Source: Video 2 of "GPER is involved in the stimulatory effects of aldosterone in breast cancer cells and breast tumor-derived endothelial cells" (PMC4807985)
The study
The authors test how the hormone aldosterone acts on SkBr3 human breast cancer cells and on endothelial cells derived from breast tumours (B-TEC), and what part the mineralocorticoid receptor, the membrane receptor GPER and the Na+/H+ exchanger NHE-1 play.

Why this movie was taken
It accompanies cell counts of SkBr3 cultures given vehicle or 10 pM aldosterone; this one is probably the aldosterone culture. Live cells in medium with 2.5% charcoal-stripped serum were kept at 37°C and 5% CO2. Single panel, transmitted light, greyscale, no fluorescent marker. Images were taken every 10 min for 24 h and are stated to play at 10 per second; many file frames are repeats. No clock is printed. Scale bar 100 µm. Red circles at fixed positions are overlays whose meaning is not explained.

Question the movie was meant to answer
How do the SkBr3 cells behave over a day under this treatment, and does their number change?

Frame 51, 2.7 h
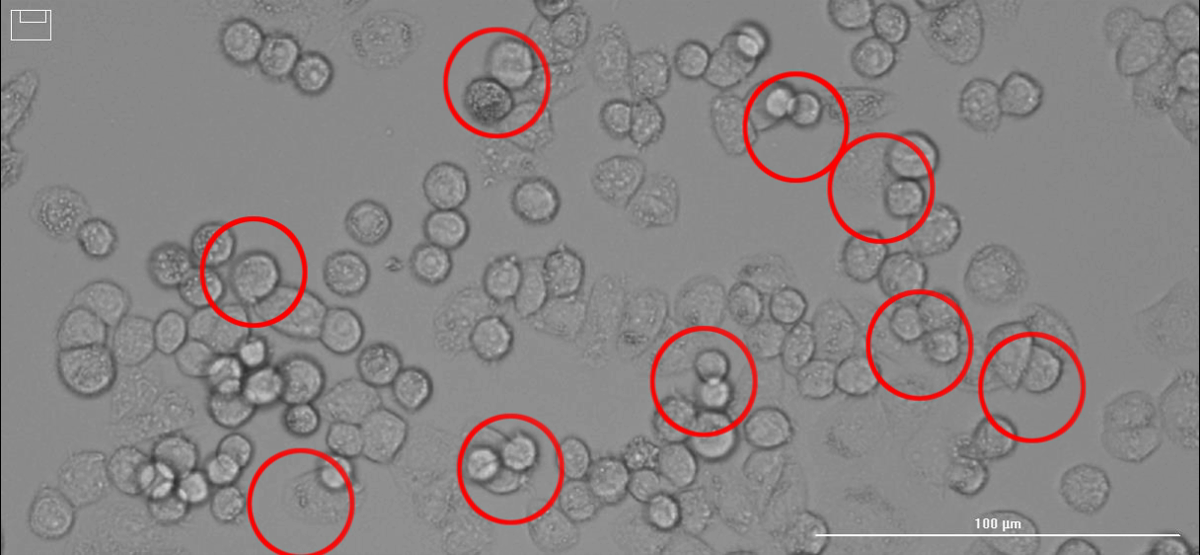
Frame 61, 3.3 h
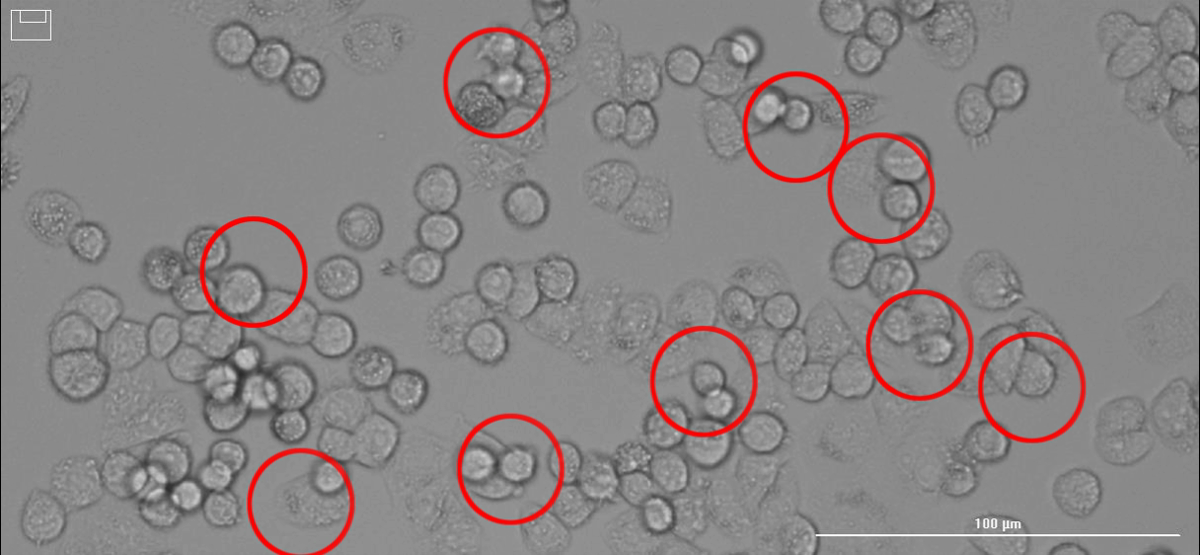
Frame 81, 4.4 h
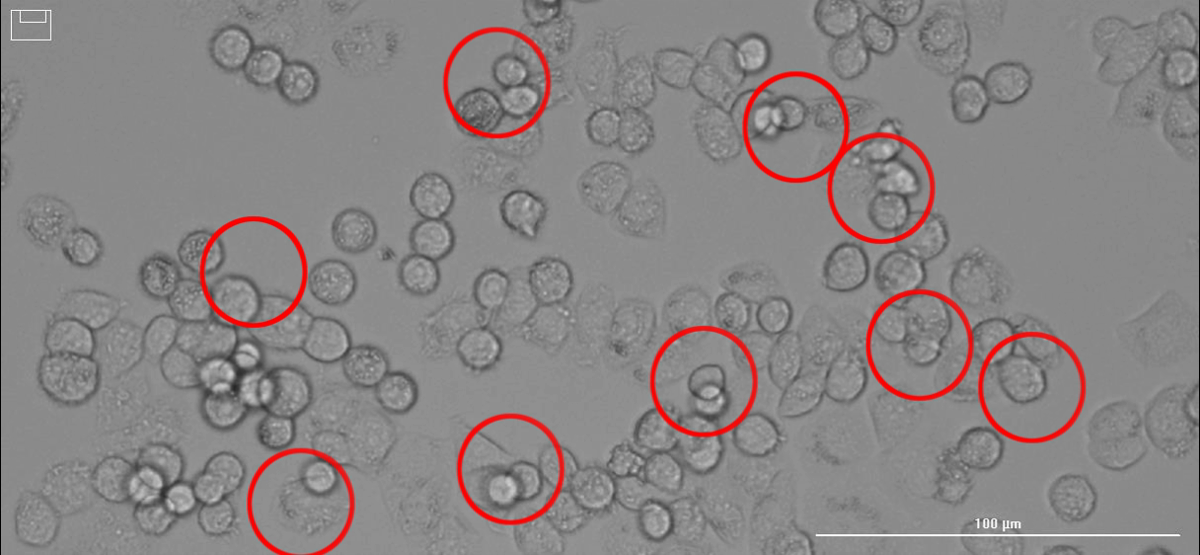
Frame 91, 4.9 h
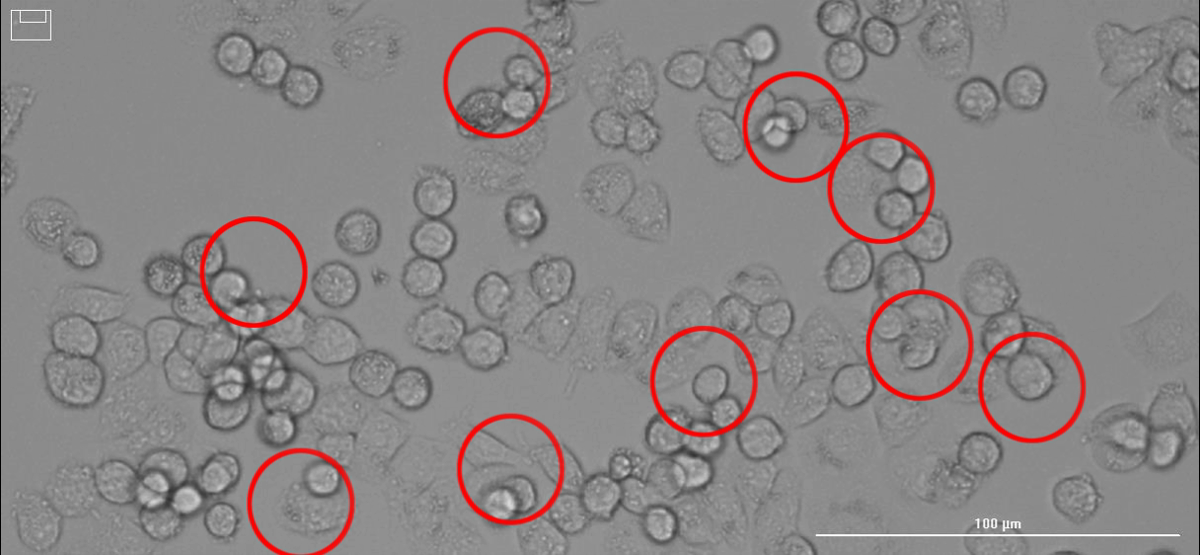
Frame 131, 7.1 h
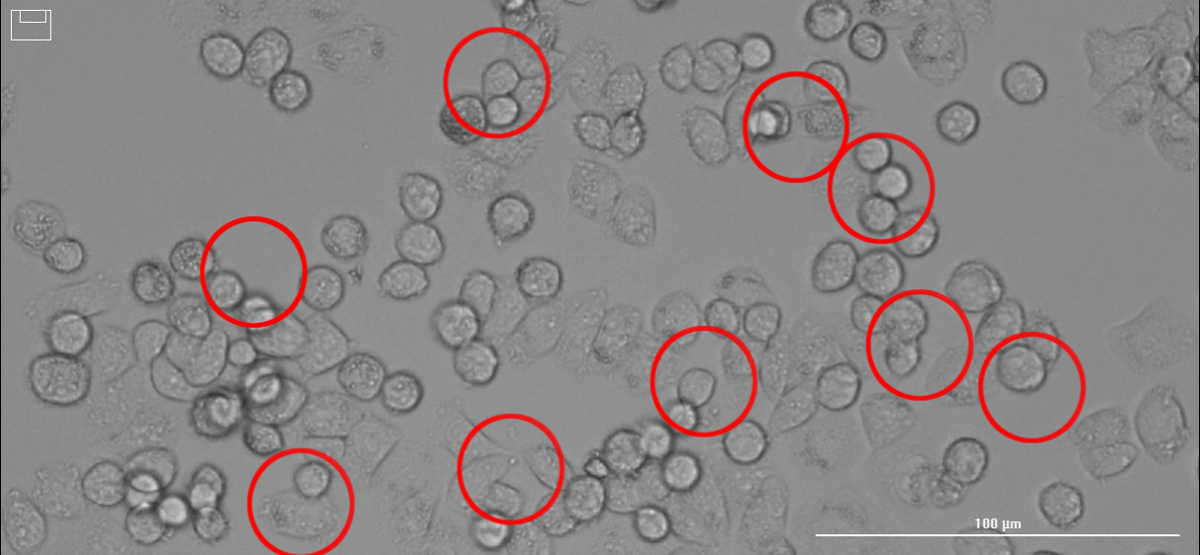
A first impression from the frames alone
Sister cells often differ in adhesion: one spreads, the other stays a round ball. Seen: after division in the lower circle, one body becomes a thin cell by 7.1 h while the other stays bright and round. In the upper circle one daughter broadens first. In the rightmost circle, after about 13 h, a round body remains beside an increasingly spread, granular cell. In the upper-right circle a round body sits on a flat cell until it is gone by 14.2 h. Established: daughters normally respread along retraction fibres and remaining adhesions. Inference: when division is tilted or takes place above neighbours, one daughter may inherit the substrate contact and the other be left on top. That would feed the loose floating pool, so dividing cells could be a source of detachment. Identity is uncertain where a flat neighbour was already present.

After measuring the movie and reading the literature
Newborn sister cells often flatten at different times
In seven of eight dividing cells followed in this movie of breast cancer cells, one daughter flattened onto the dish before the other, and at least four of the seven late daughters clearly flattened too, so this looks more like uneven timing than lasting loss of grip.

Before dividing, an attached cell rounds up; afterwards its daughters normally flatten again. The first reader saw one daughter flatten while the other stayed a ball, and proposed that tilted divisions leave one daughter without a grip and so feed the floating cells.

First, the limits. Tilt cannot be measured without depth images, and there is no dividing control. The test the reader proposed did not clearly favour the idea: in four measured pairs, gaps between sisters were no larger than chance pairing could give (p=0.23, the minimum possible); by eye, in eight pairs, p=0.05, unblinded.

The uneven timing is seen. Of eight circled pairs that could be followed, seven had one sister flat at least five images before the other; in the eighth both were round at the end. A contrast measure on four pairs gave the same order at every threshold. An uncircled division probably gave two daughters that both stayed round.

Some details were wrong. In the rightmost circle the flat granular cell was there before the division; the two real sisters both began round. In the upper-right circle the ball did not vanish: a round cell sits beside the flat sister one image later and flattens soon after. Of seven late sisters, four clearly flatten, two change only partly, and one, whose pairing is only probable, disappears. This is delay more than lasting loss of adhesion, and it does not show that division feeds the floating pool.

A late sister perched on another cell is my best explanation, but a perch is seen in only three of seven pairs. In four of four measured pairs the late sister had the higher contrast just after division, barely so in one. Independent variation between daughters remains a real rival.

The hours are unreliable: the Methods state 10 minutes per image for 24 h, but 45 images at that spacing cover about 7.3 h. The other SkBr3 movie shows no division to follow in its 40 images, so neither repetition nor an aldosterone effect can be tested.

The source paper was not found to mention the behaviour. It is known elsewhere: Ras-expressing MCF10A cells respread unevenly in 37% of divisions with tilted spindles (PMC7614879), and HeLa cells lacking ASK1 show uneven timing of daughter adhesion (PMC5048754). What remains is one uncontrolled field of a new cell line: a modest new case of a known kind.

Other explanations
1. Independent variation in respreading time, not set by division geometry (about 30%). For: measured sister gaps fit random pairing (p=0.23); no clear perch in 4 of 7. Against: late sister already higher in contrast in 4 of 4; eye-score p=0.05.
2. Raised ERK signalling tilting divisions, as with oncogenic Ras in PMC7614879 (about 10% as main cause). For: similar appearance; Figure 1 shows aldosterone raising phospho-ERK in SkBr3 within 15 min. Against: no inhibitor, no dividing control, treatment label inferred.
3. Mistaken pairing with a pre-existing flat neighbour. Shown for the reader's rightmost case; possible in lower; not seen on frame-to-frame tracking in central, left, upper and third circle.
4. Dying or unfit late sister (about 5%). Against: 4 of 7 clearly flatten. Possible for lower.
5. Clock error (affects hours, not order). Methods give 10 min for 24 h, about 145 images; 45 exist. At 10 min the film spans about 7.3 h and gaps of 5-20 steps are about 50-200 min; stretched to 24 h, about 3.3 times longer. Bleb-stage division over 2-3 images fits 10 min better (inference).

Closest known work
PMC7614879 (opened), the nearest: MCF10A with oncogenic Ras. Same: brightfield sister pairs, one daughter spreading ahead (area ratio 2 or more in 37% with Ras; below 2 in 97.5% of controls), linked to tilted spindles and broken retraction fibres; resolves in interphase. Differs: cell line, oncogene, controls, tilt measured.
PMC5048754 (opened): HeLa lacking ASK1 show 'uneven timing of daughter cell adhesion to the substratum', daughters in different focal planes. Same sign; other cause and cell.
PMC4949487 (opened): HeLa anaphase daughters with unequal adhesions and tilted spindles on high fibronectin. Supports the mechanism; no long respreading.
PMC10104879, PMC5505699 (not opened; abstracts): mitotic cells lower matrix adhesion and hold neighbours more; mitotic deadhesion can lead to cell-in-cell entry.
Left as new: only the case itself, 7 of 8 pairs in one uncontrolled SkBr3 field.

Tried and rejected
Automatic count of bright bodies: missed divisions visible by eye, discarded. Random-pair test: four measured pairs cannot reach significance, and it did not support a sister-specific effect. Vehicle comparison: no division to follow in any of 40 images. Rightmost granular cell as sister: rejected. Upper-right sister lost: rejected on position. Uncircled division near frame 91: pairing too uncertain to count, but it looks equal. Searches for HER2 or SkBr3 sister asymmetry found nothing direct.

